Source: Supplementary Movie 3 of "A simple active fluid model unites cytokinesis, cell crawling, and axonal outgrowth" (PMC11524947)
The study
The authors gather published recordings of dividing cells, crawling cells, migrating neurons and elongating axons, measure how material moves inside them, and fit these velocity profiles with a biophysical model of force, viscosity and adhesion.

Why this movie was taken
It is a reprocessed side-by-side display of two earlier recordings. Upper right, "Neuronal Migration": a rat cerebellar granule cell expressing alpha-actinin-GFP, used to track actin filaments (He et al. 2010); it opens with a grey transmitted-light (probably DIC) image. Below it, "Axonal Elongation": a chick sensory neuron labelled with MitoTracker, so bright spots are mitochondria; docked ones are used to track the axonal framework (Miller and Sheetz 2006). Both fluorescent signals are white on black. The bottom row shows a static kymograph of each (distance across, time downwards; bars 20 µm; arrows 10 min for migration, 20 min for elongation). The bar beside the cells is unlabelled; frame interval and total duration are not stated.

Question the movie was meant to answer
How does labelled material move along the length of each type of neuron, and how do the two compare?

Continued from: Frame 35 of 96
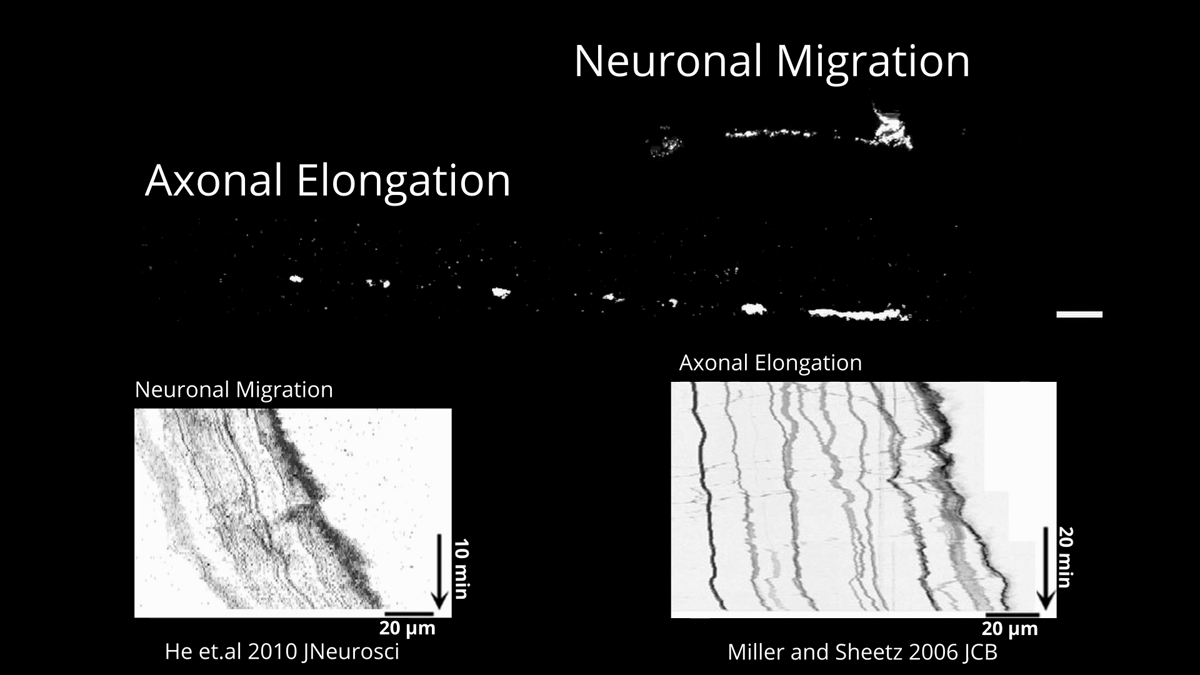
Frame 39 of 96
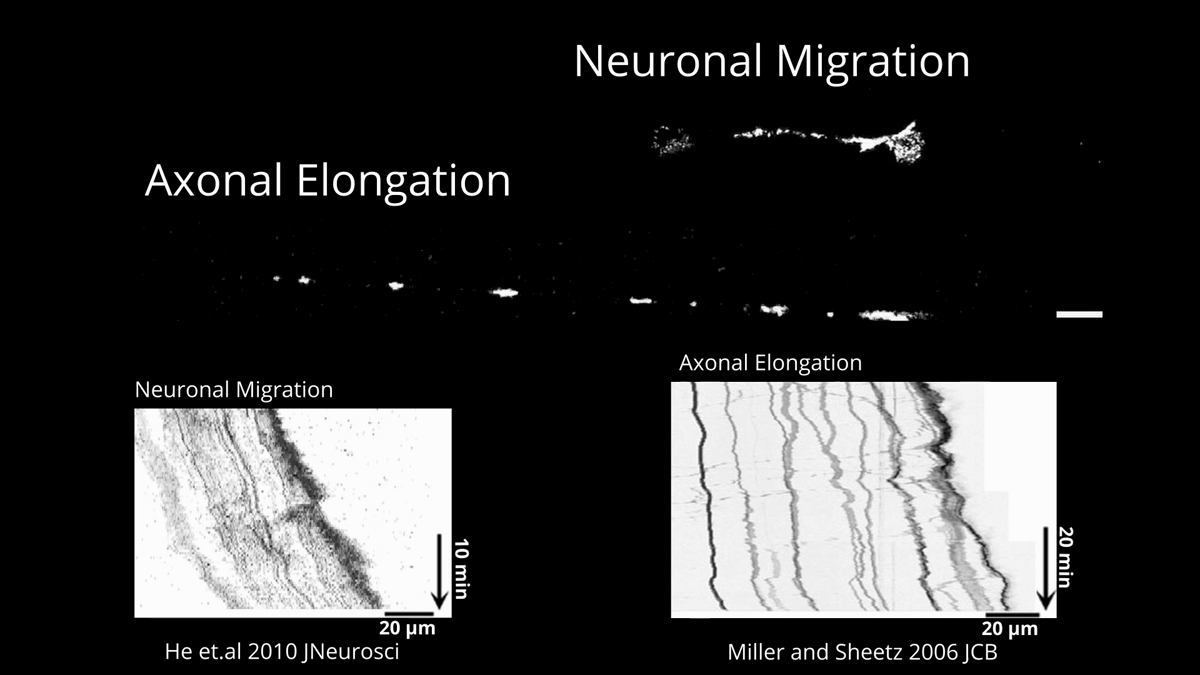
The sensory axon is elongating again, now mainly by stretching in mid-shaft. The first three docked mitochondria stay almost fixed at first, while the fourth and those beyond it advance together, so the gap behind the fourth widens. Growth cone pull probably reaches back to this region, where the framework yields and adhesion may hold the proximal part. Off-axon specks are visible again at their earlier places, so the axon's sideways swing was largely its own movement. In the last step most docked mitochondria advance unevenly while a speck shifts slightly the other way, so any reframing hides advance instead of creating it. The terminal cluster splits at its rear, and the detached segment follows it forward while shrinking, so mitochondria are probably redistributing. A small mitochondrion near the most proximal one appears first ahead of it and later behind, possibly retrograde transport, though they may be different organelles.

The granule cell's rebuilt cone now accompanies renewed migration, with its front gaining somewhat more than soma and process. Its side spike retracts, alpha-actinin reorganises into a rounded, speckled fan with a dense neck, and a new spike later emerges. That fits actin turnover at the cone while traction resumes.

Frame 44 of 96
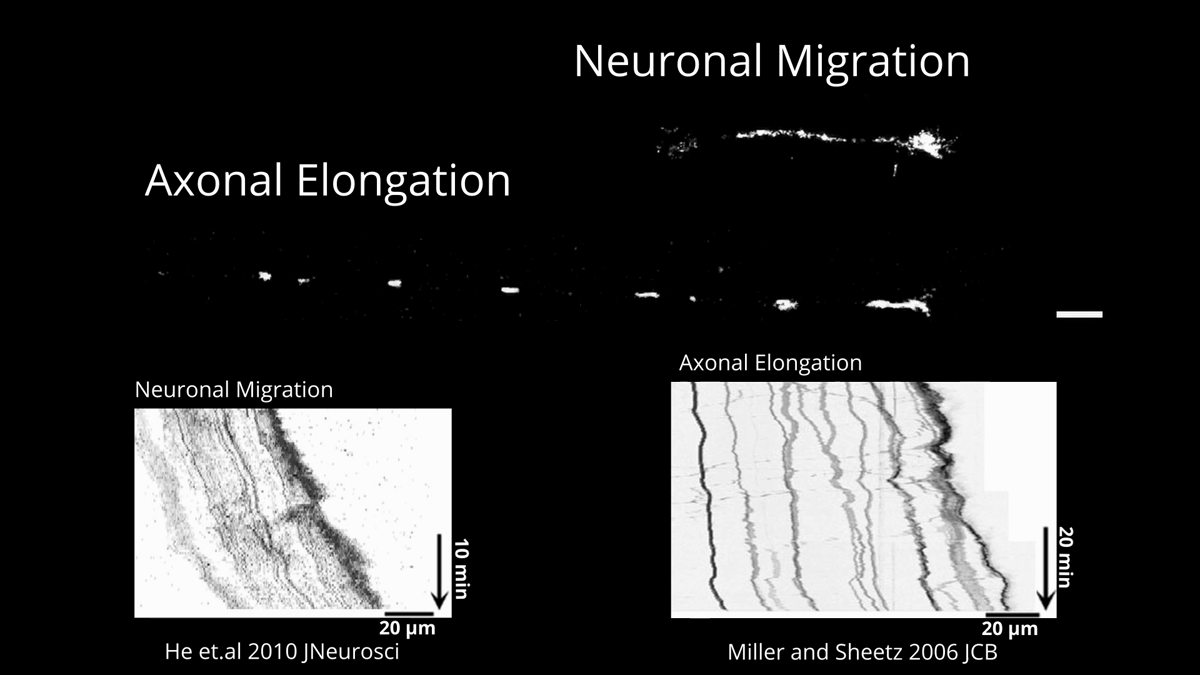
The granule cell is migrating with its front in the lead, and its cone clearly gains more than its soma. The oblique spike retracts while alpha-actinin gathers into a compact, bright cone, and the dense neck behind it thins to a sparse stretch, so actin has probably been drawn forward or disassembled there. A thin side protrusion appears and stays in place as the cone moves past, then fades near its base. It is probably an adherent filopodium or retraction fibre left behind.

The sensory axon gains only modestly. Its two most proximal docked mitochondria stay fixed, and those beyond advance before partly slipping back. The terminal cluster's front gives up most of its gain, suggesting pull followed by recoil. The small segment behind the cluster follows it and probably rejoins it.

Retrograde transport is now much clearer. A small mitochondrion appears on the somaward side of the third docked one, probably having split from it, then runs past the second toward the soma while that one barely moves. It closes on the most proximal docked mitochondrion and probably passes it, because a brighter mitochondrion then lies beyond it on the somaward side, where a small one had been drifting. Dynein is the likely motor.

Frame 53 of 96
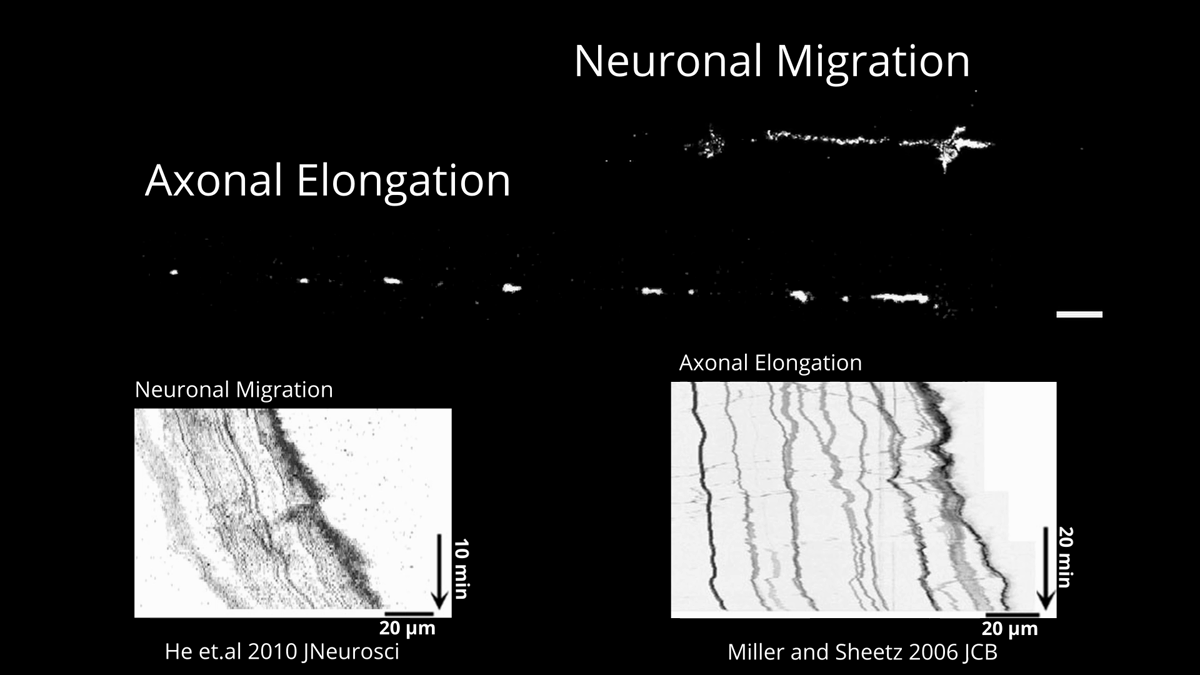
The granule cell advances in two phases, front first and cell body second. Its cone first gains most of the ground while the soma lags; then front gain slows and the soma and process patches surge forward, ending almost level with the advance of the cone's core but behind that of its forward point. Tension built up by the cone, perhaps with rear contraction, may pull the body along. The compact cone reopens into oppositely directed side lobes and a forward point. The longer lobe hardly moves as the point extends, so it may be adherent and serve as an anchor, though adhesion is not labelled. The earlier thin side protrusion disappears.

The sensory axon barely elongates. Proximal docked mitochondria and the terminal cluster's front show little net change, while the group just behind the cluster advances, so strain is local to the distal shaft. Faint specks spread ahead of the cluster, probably mitochondria entering the cone. The bright mitochondrion beyond the proximal docked marker continues somaward, running and pausing, while that marker stays in place. This separates motor-driven cargo from the slow framework. Later arrivals there cannot be followed confidently.

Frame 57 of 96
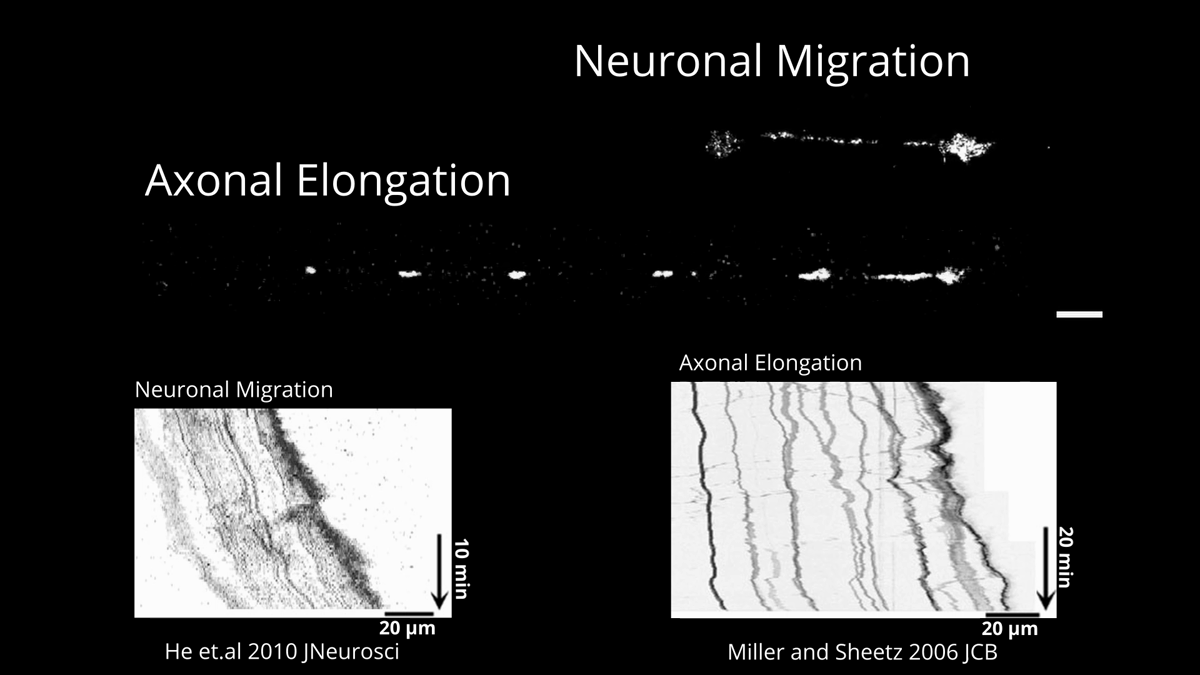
The granule cell brings its cell body forward while dismantling the spread cone that led the last advance. Its soma and the cone's core both move ahead slightly, but the forward point first lengthens and then withdraws, leaving no net gain at the very front. The opposed side lobes also retract, the longer one thickening first, and alpha-actinin gathers into a compact, rounded cone. If that lobe was an anchor, as I suggested, it was a temporary one. Alpha-actinin patches along the process thin out and hardly advance, so the soma closes on them, probably pushed by rear contraction or drawn by process tension.

In the sensory axon, the proximal cargo mitochondrion keeps moving somaward, dims and leaves the field while docked neighbours creep forward. A small one behind the terminal cluster appears to run rearward and join the next group, again probably dynein transport. The cluster lengthens at its front while its rear stays, and a lobe forms where specks lay, so mitochondria are probably entering the cone. A final distally weighted advance suggests stretching, though reframing may contribute.

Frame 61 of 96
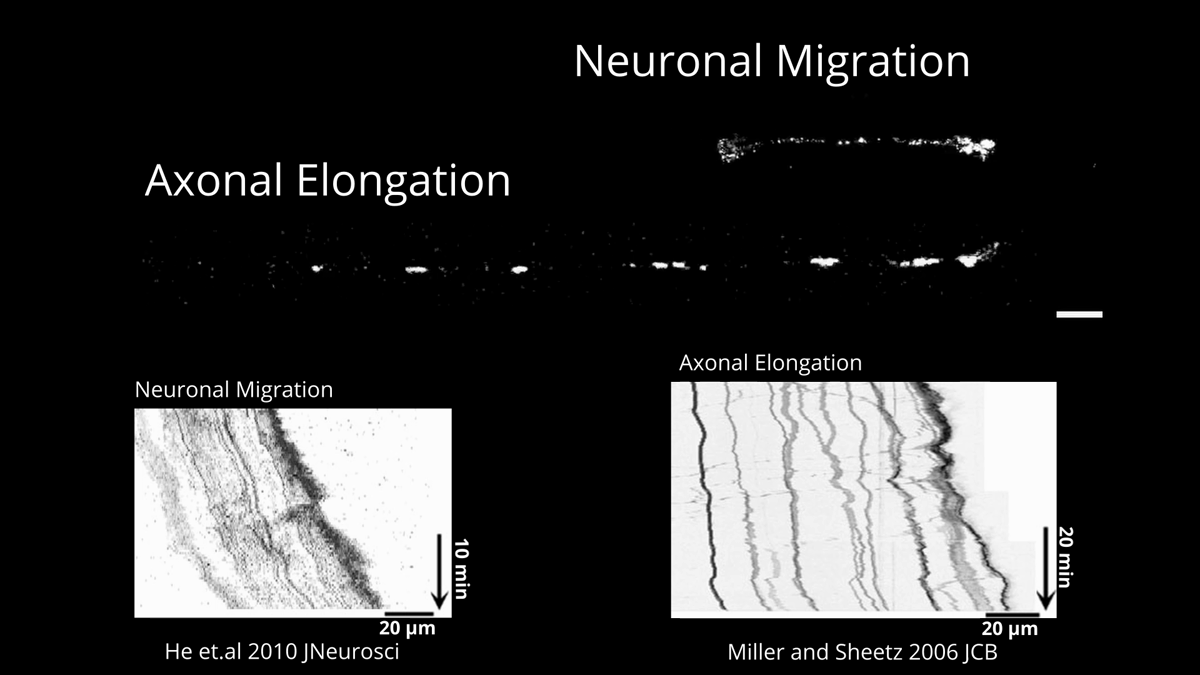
The sensory axon is elongating mainly by stretching its distal half. The third docked mitochondrion stays almost fixed, while the terminal cluster's leading mass moves steadily ahead and pulls away from the segment behind it. The group before that first lengthens rearward, then compacts and advances. This supports distal stretching under growth cone pull; the widening spacing cannot come from reframing alone, though mitochondrial redistribution probably adds to it. The fourth docked mitochondrion separates into a pair, by fission or by two overlapping organelles sliding apart. An oblique trail of mitochondrial signal brightens beyond the cluster, so mitochondria are probably entering an off-axis part of the cone.

The granule cell is still consolidating. Its cone's core moves forward against a front that hardly gains, making the cone smaller, while alpha-actinin fills the sparse neck behind it. The soma holds, then steps forward as its alpha-actinin brightens and the cone's thins. Cortical actin may be strengthening there for contraction, but a focus change could also explain the brightening.

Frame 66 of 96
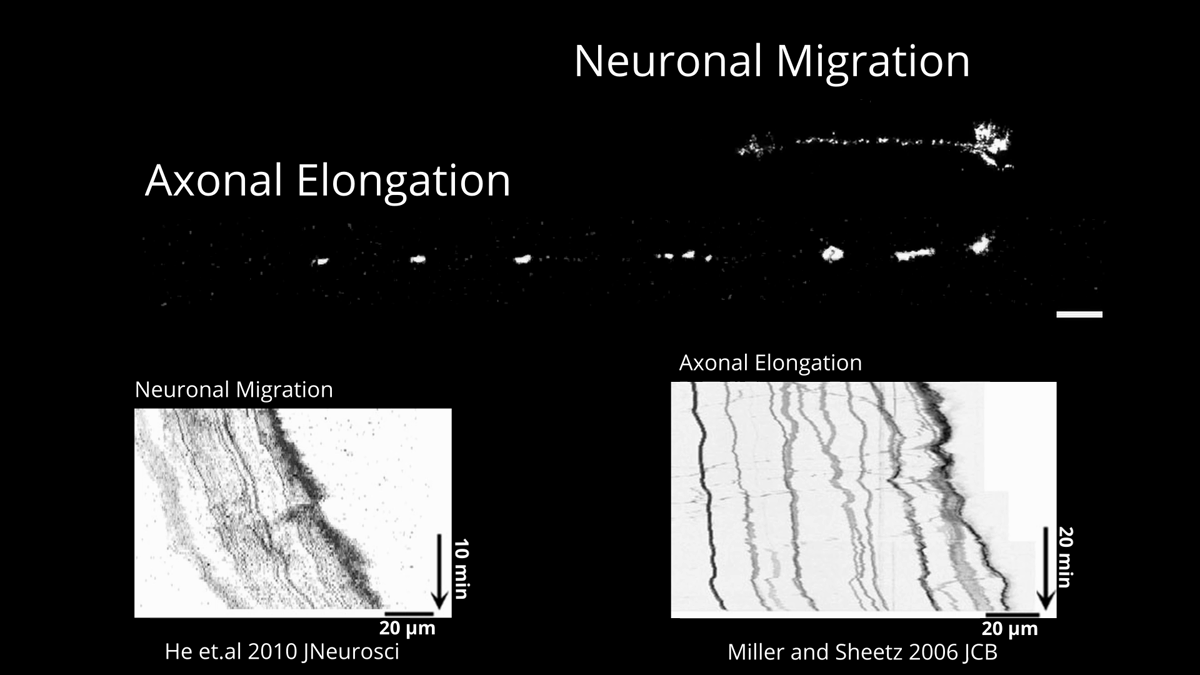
The granule cell has re-spread its growth cone and then resumed moving as a near-unit. Alpha-actinin first rearranges into a broad, rounded fan while the cone's front holds; a forward-slanting spike then emerges from one side, and cone and soma advance together. New actin-rich contacts probably restored traction, though adhesion is not labelled. The soma gains slightly more overall, so it is still catching up. Its alpha-actinin dims as it advances, which weakens my idea that cortical strengthening was driving it forward; rear contraction remains possible without a brighter cortex.

The sensory axon advances unevenly. Its docked mitochondria hold or slip slightly at first, then shift forward together, though reframing may contribute. The terminal mass pulls away from a nearly stationary segment behind it, fitting distal stretching or mitochondrial redistribution. The oblique trail is lost as the mass compacts, so entry into the cone was not sustained. A small mitochondrion leaves the fourth docked group and apparently reaches the third, probably retrograde transport.

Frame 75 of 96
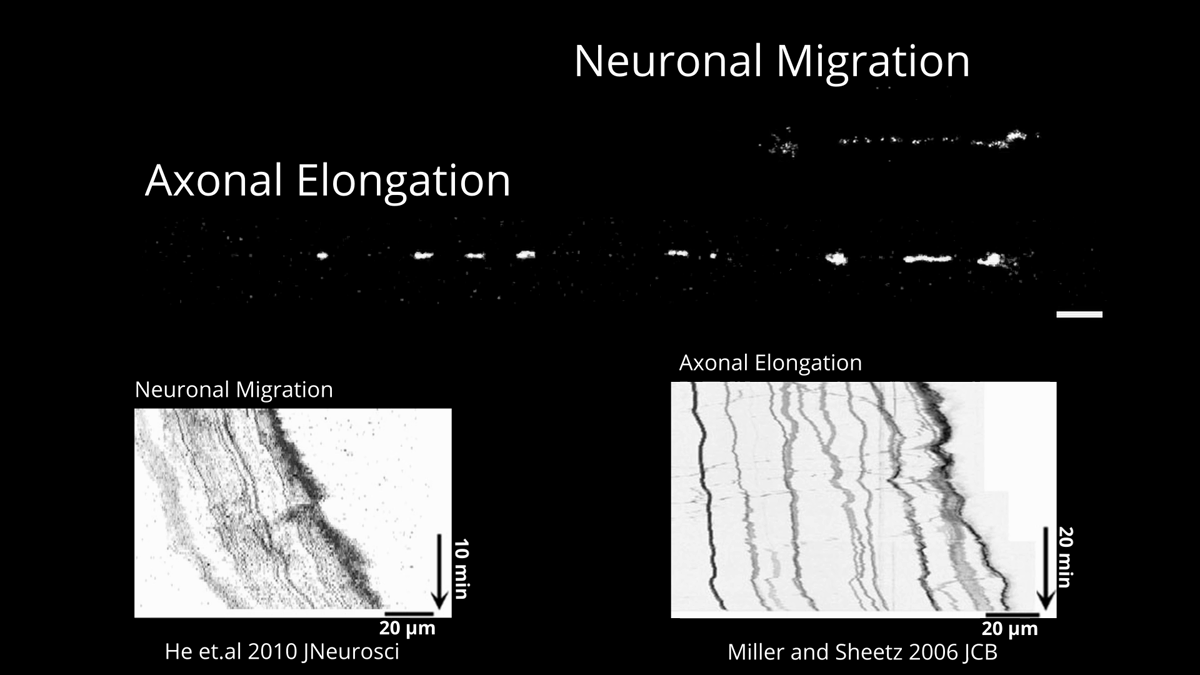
The granule cell brings its body forward while its growth cone shrinks, so broad spreading is not needed for this advance. The alpha-actinin fan breaks into splayed fingers, shrinks and ends as a slender forward-pointing wedge. Soma and process patches meanwhile gain about twice as much ground as the cone's front, so the cell shortens. Lateral adhesions have probably been released, with traction continuing through fewer contacts; tension stored in the process or rear contraction could also carry the soma. Signal dims in soma and process by the end, so the gap opening ahead of the soma may be faint actin rather than stretching.

The sensory axon lengthens modestly: proximal docked mitochondria barely move, while the terminal mass gains more. The segment behind it lengthens, probably by mitochondrial spreading as well as strain. Specks reappear ahead of the terminal mass, first off-axis and then in line with the shaft, so mitochondria probably resume entering the cone. A mitochondrion emerges beside the second docked one, moves toward the tip, then stalls before the third, probably anterograde cargo that docks.

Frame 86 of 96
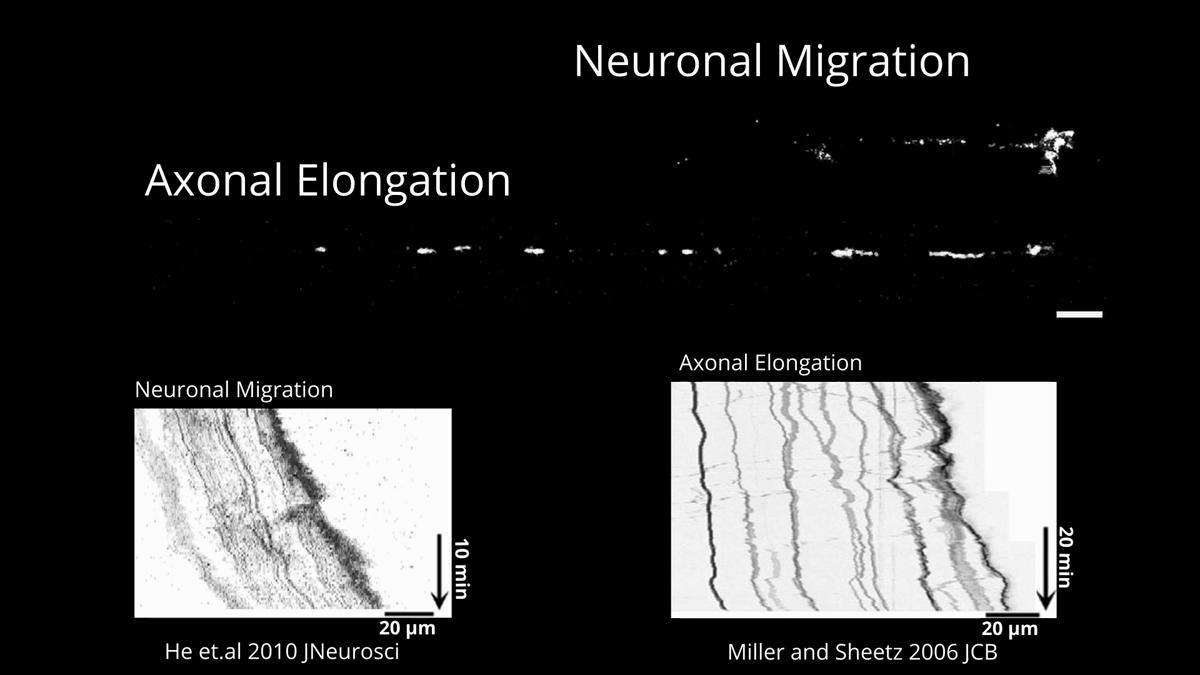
The sensory axon is now stretching distally, while the granule cell rebuilds its cone and its front takes the lead again. In the axon, the most proximal docked mitochondria and those at mid-shaft gain little or nothing, the segment behind the terminal mass gains more, and the terminal mass gains most. That gradient fits growth cone pull resisted by proximal adhesion. A simultaneous brightness change and small rearward shift suggest a time gap or reframing at the main jump, but neither explains the widened spacing. The terminal mass also shrinks, swings off-axis and realigns, so mitochondrial redistribution contributes. Small mitochondria appear behind the distal segment and then extend the next group, probably by retrograde transport. The cargo I thought had docked moves back toward the soma, so it had only paused.

In the granule cell, alpha-actinin spreads from a wedge into a side lobe, then a spike, then a broad cone with a forward lobe. The whole cell moves forward, but the cone's front gains somewhat more than the soma and about twice as much as the process patches. Renewed contacts have probably restored traction at the front.

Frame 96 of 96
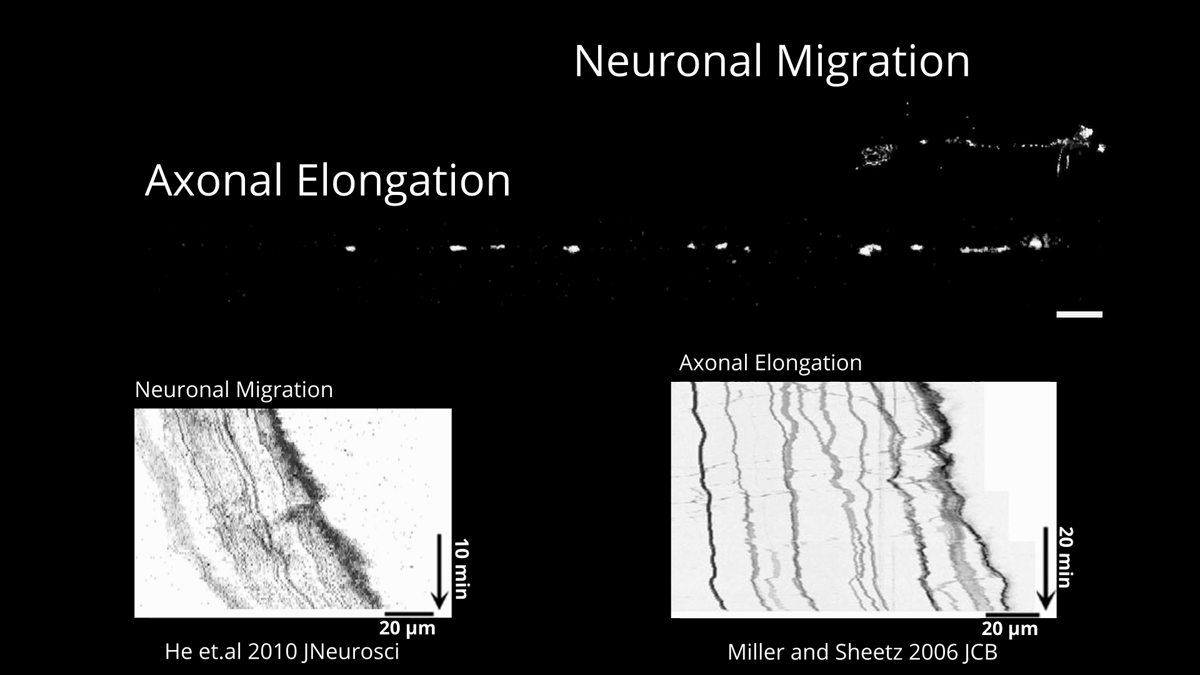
The granule cell ends with its cell body catching up to a slowing front. Its soma advances two to three times as far as the cone's front, so the cell shortens. Alpha-actinin leaves the broad cone for a smaller, ragged remnant and a separate spot just ahead of it, while thin side spikes stay in place, probably retraction fibres or adherent filopodia. The soma's signal sharpens into a cortical ring as it advances. That partly revives my idea of cortical actin contraction, though focus could contribute, and stored process tension could also draw the soma forward.

In the sensory axon, distal stretch is being undone from behind. Docked mitochondria from the proximal end to the segment behind the terminal mass shift forward by similar amounts, but the terminal mass ends where it began. A faint speck beside the axon hardly moves, so the shared advance is mostly the axon's own. The shaft is therefore closing on a stalled tip, perhaps by distal contraction or by loosened proximal adhesion; mitochondrial redistribution may add to it. Specks ahead of the mass suggest mitochondria entering the cone. A small mitochondrion detaches from the leading edge of the large group behind the distal segment, moves ahead of it, then travels with its neighbours as if docked.

